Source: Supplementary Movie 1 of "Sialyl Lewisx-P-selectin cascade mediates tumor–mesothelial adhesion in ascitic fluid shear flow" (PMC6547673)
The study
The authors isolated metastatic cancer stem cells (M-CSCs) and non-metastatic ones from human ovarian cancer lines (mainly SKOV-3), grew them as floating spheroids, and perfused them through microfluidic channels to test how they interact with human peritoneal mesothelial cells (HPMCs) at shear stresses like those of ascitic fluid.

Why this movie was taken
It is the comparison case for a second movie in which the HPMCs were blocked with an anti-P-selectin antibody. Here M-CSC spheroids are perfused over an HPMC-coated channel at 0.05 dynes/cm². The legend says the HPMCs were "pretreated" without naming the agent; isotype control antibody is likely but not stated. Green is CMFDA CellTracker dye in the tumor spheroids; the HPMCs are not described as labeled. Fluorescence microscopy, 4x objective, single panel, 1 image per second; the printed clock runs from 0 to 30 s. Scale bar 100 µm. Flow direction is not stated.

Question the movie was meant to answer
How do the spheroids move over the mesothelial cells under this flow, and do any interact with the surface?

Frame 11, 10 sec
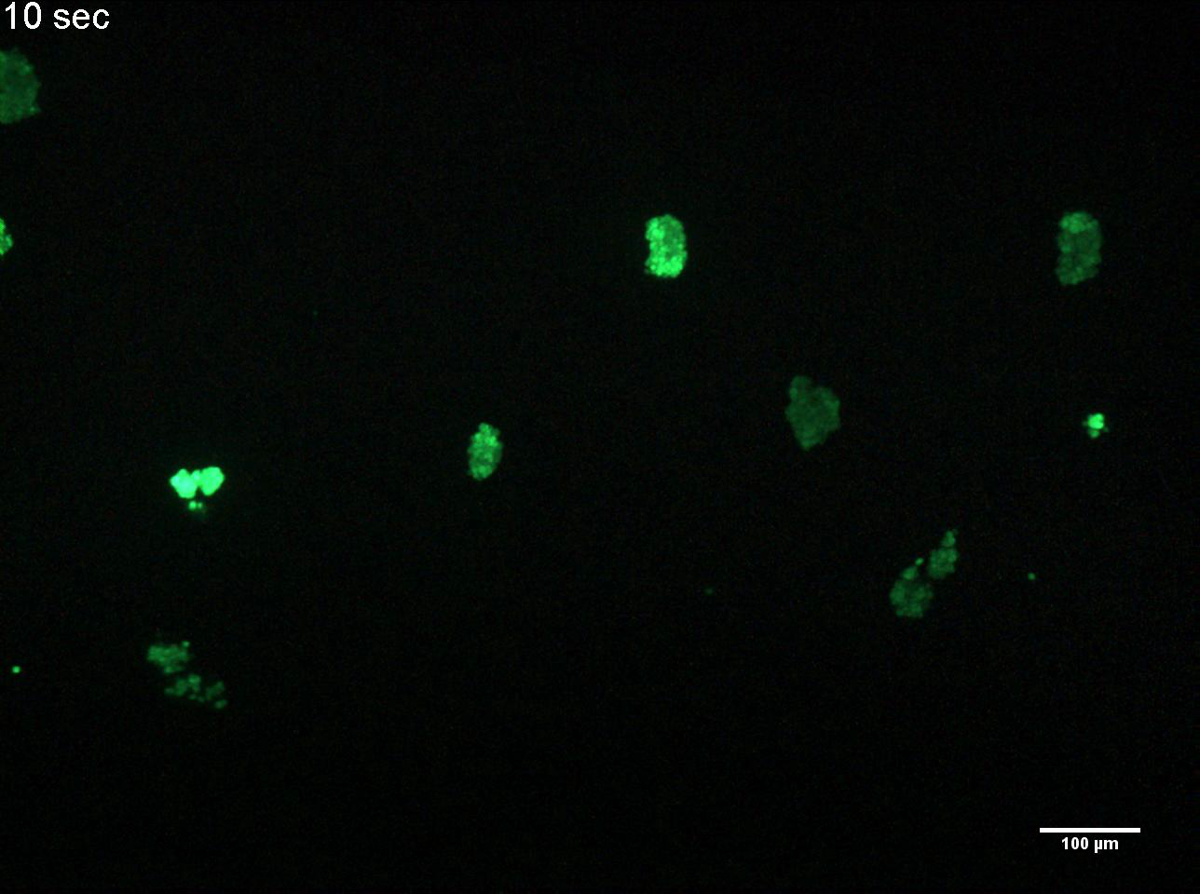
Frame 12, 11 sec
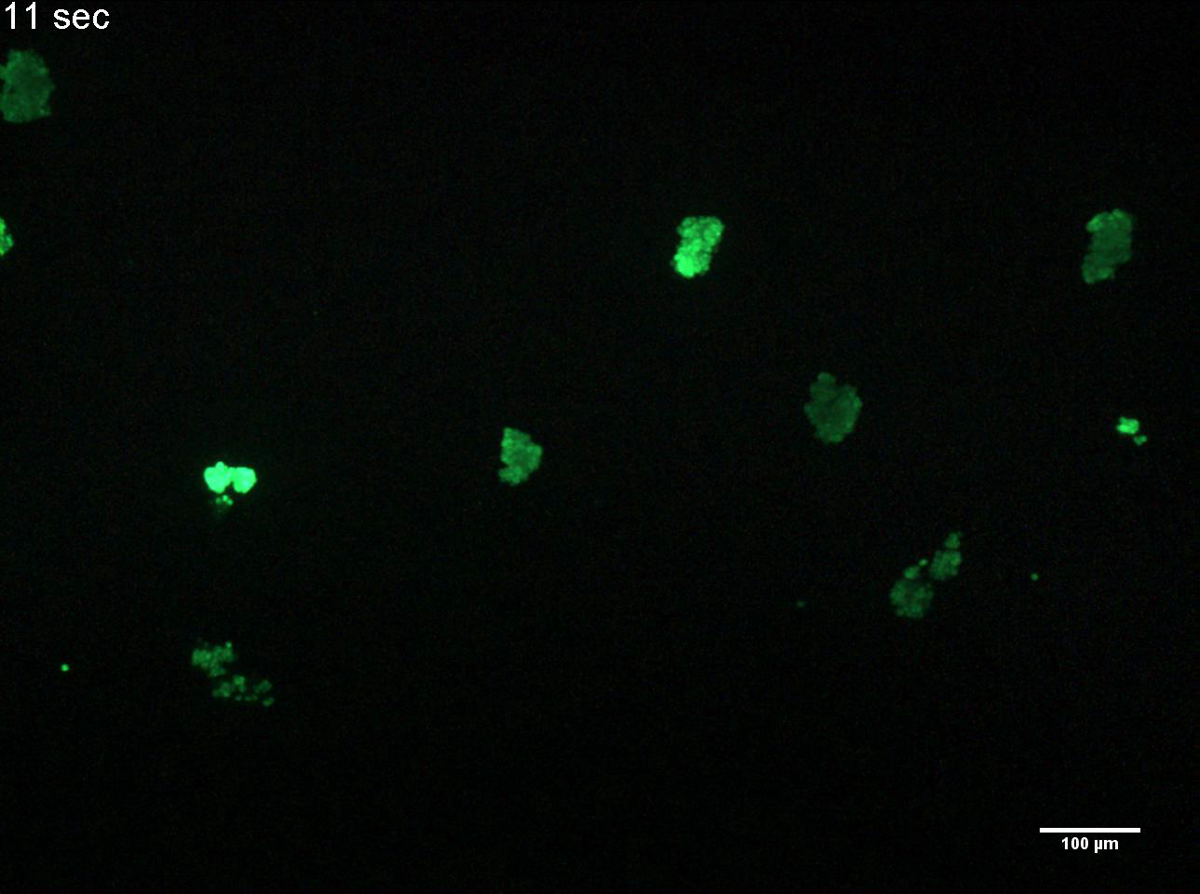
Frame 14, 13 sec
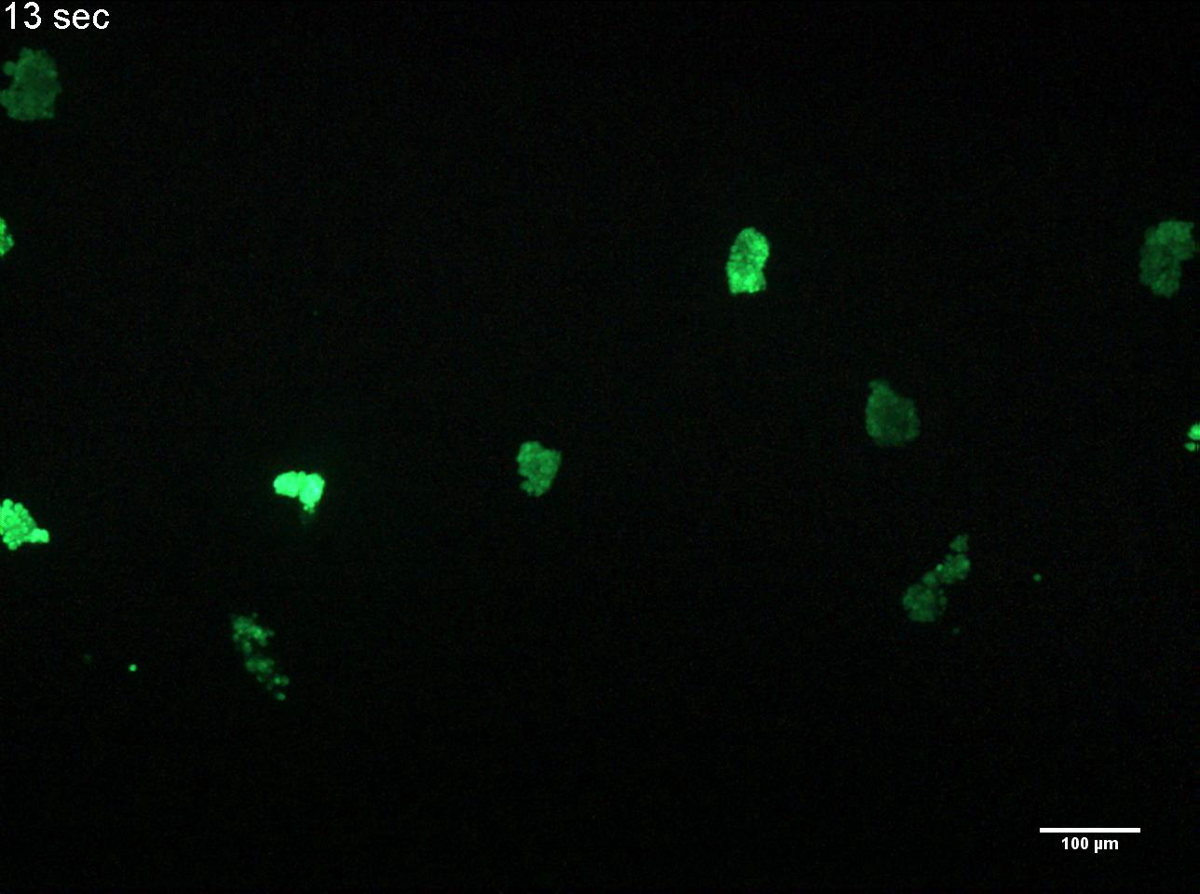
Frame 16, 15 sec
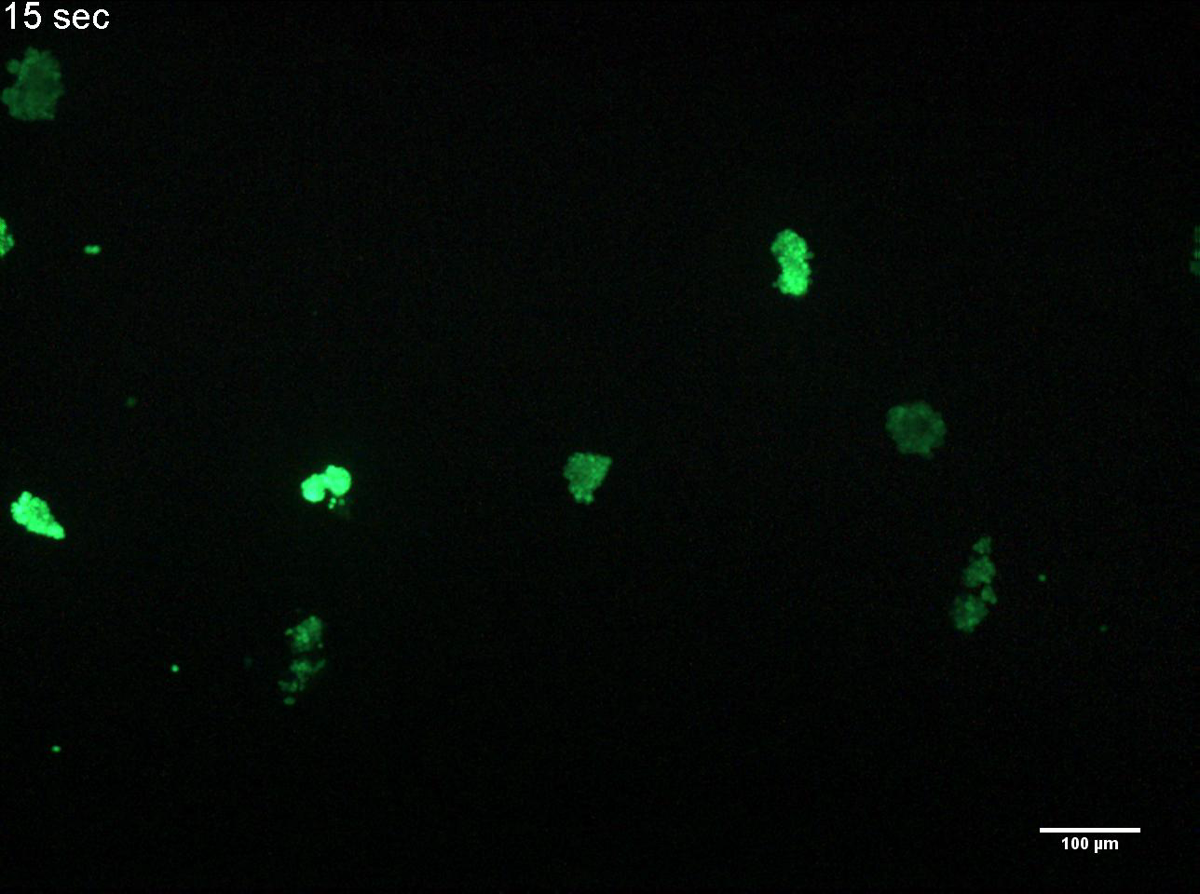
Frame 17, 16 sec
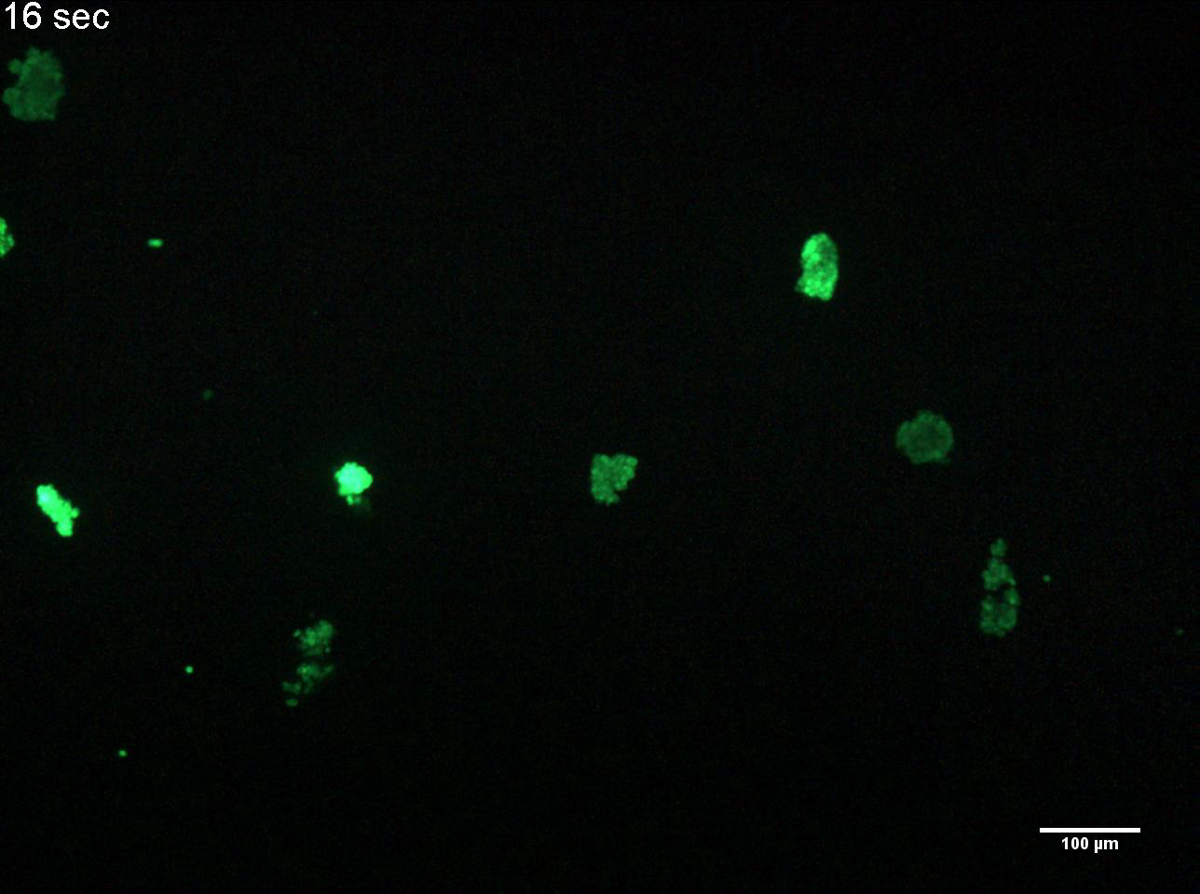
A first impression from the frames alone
End-over-end turning covers a similar distance per half-turn while the spheroid slows. Seen: the lobes overlap into a compact disc near 9, 12, 16, about 19-20 and about 25 s. Travel between overlaps stays near 80-105 µm by my reading, while half-turns lengthen from about 3 to about 5 s and speed falls. Known: free tumbling follows the local shear rate, and rolling with traction ties turning to travel. Inference: if shear was unchanged, turning that slows in proportion to travel favours traction on the mesothelium. Travel exceeds my rough half-perimeter (about 70 µm), so it would be rolling with slip. A fall in flow would slow both together too.

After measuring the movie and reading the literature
A slowing tumour clump rolls with slip
One two-lobed tumour clump turns over and over while slowing on a layer of cells, and the distance it covers per turn shrinks rather than staying fixed, which might mean it grips the surface better, but this was clear in only one clump and grip was not tested.

Three tests the traction idea needs could not be done: shear at the spheroid, its height, and size-matched blocked spheroids. The available comparison of large spheroids does not clearly favour P-selectin.

Spheroids carried above a cell layer turn because fluid nearer the floor moves more slowly. If they also grip, turning is geared to travel, as for a wheel. The first reader saw one two-lobed spheroid keep a similar travel per half-turn while slowing, and inferred grip.

The poses are real: the lobes overlap at frames 10, 13, 17, 20 and about 25, with 102, 94, 93 and 82 µm between them. Over the whole track, however, travel per full turn drifts from 244 to about 162-182 µm, and mirror-image half-turns agree. About half of that fall comes from the first frames after entry; from start 9 it is 205 to 162. There are only about three independent turns.

The inference does not follow. Free translation and rotation both scale with shear, so constant travel per turn is also what free tumbling predicts. What could indicate grip is a changing gearing. With a perimeter of about 150 µm, rim travel per distance rises from 0.6-0.7 to about 0.9, while published values for a free lymphoid cell give about 0.65. This sustained rise is clear in 1 of 3 main-movie spheroids with enough turns. T4 changes by about 10%, and T0 slows with no steady trend.

Falling flow is an incomplete explanation: a neighbour speeds up while this one slows and a speck still runs at about 80 µm/s. Yet most spheroids, and many specks, are slower late.

Across movies the ratio is 0.77-0.85 in 5 of 5 large unblocked spheroids, 0.45 in a small unblocked one, 0.40-0.56 in five Fc spheroids half as wide, and about 0.52-0.71 in two small clusters on adhesive P-selectin-Fc. Of two large blocked spheroids, one gives about 0.65 and one about 0.85-0.9. Size can account for this pattern.

Seen: turning with slip, and a drift in one spheroid. Untested: bonds, P-selectin, settling, or friction on a rough layer. The paper figures I opened plot translation only; Supplementary Figs 1 and 4 were read as legends only. Rotation tracking of HL-60 cells on P-selectin already established the diagnostic, so what remains is one possible case in a tumour spheroid. Faster imaging, near-wall beads and size-matched blockade would decide it.

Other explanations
1. Reader's logic (turning slowing in proportion to travel favours traction): rejected as a test. Free translation and rotation both scale with shear, so constant travel per turn is the free-tumbling prediction too.
2. Fall in flow: keeps travel per turn constant, so fits frames 10-20 (102, 94, 93 µm) well. Against: T6 re-accelerates and a late speck is fast. For: most spheroids are slower late, many specks decelerate, no early fast speck was found for comparison. About 0.2 as main cause of slowing.
3. Settling nearer the floor, or friction on a rough cell layer, without bonds: lowers speed and raises turning per distance. Cannot be separated from bonds here. About 0.3; overlaps the best reading.
4. Size and shape: within the main movie 5 large spheroids give 0.77-0.85 and the small one 0.45; one large blocked spheroid is as high. Explains differences between movies at least as well as P-selectin; does not explain change within one spheroid.
5. Measurement: about 3 independent turns, one frame per second, first turn just inside the edge, last turn ending in a still pose. About 0.15 that the drift is mostly this.

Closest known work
Nearest, opened: PMC5349612, rotation tracking of HL-60 cells on P-selectin. Traction gives v = r*omega, free floating gives much less rotation per distance. Same principle and diagnostic, including switches between the two states. Left as new: only the object (a multicellular tumour spheroid on mesothelium) and a gradual change of ratio in one spheroid.
PMC4968475 (opened): translation and rotation of free spheres and cells near a wall, linear in shear; the free benchmark, no adhesion.
PMC6547673 (source, opened in parts): spheroid rolling by translation only.
PMC7463917 (opened at passages): review of selectins in ovarian cancer; no spheroid turning in what was returned.
PMC5663538 (abstract opening only): selectin rolling persistence.
Eight of ten searches used; theory journals outside PMC not reachable.

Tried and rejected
Lag-averaged pose similarity: blurred as speed changes, so replaced by matching against travel. Half-turn alias: checked with mirrored images (89 µm half, 188 full here; similar agreement in T0, T1, T12 and several controls). T1 and T12 ratios rest on about one turn each.
Turn rate against speed (log slope; 1 = constant travel): T9 0.62, T0 0.81, T4 0.39; blocked 1.05; Fc 1.15, 1.37, 1.20, -0.50; P-selectin-Fc -0.30, -0.27. Not used as evidence: speed and turn rate share the same measured period, T4 includes double-turn matches (348 µm), controls span little speed.
Automatic full-turn peaks were aliases in other2 T8, other2 T15 and other4 T3 (ratios 1.46, 1.92, 0.32). T8 and T15 were re-read in a check: T8 half-turns about 92-141 µm with perimeter 160-169; T15 uneven, half about 113-124 with perimeter 217-247, approximate. For other4 T3 a check gives 0.58, its half-turn estimate 0.71. P-selectin-Fc, an adhesive floor, thus gives about 0.52-0.71 for two small moving clusters, not clearly above Fc (0.40-0.56) and below the large main-movie spheroids. T5, T6 and T10 gave no clean recurrence. Specks did not establish constant shear.

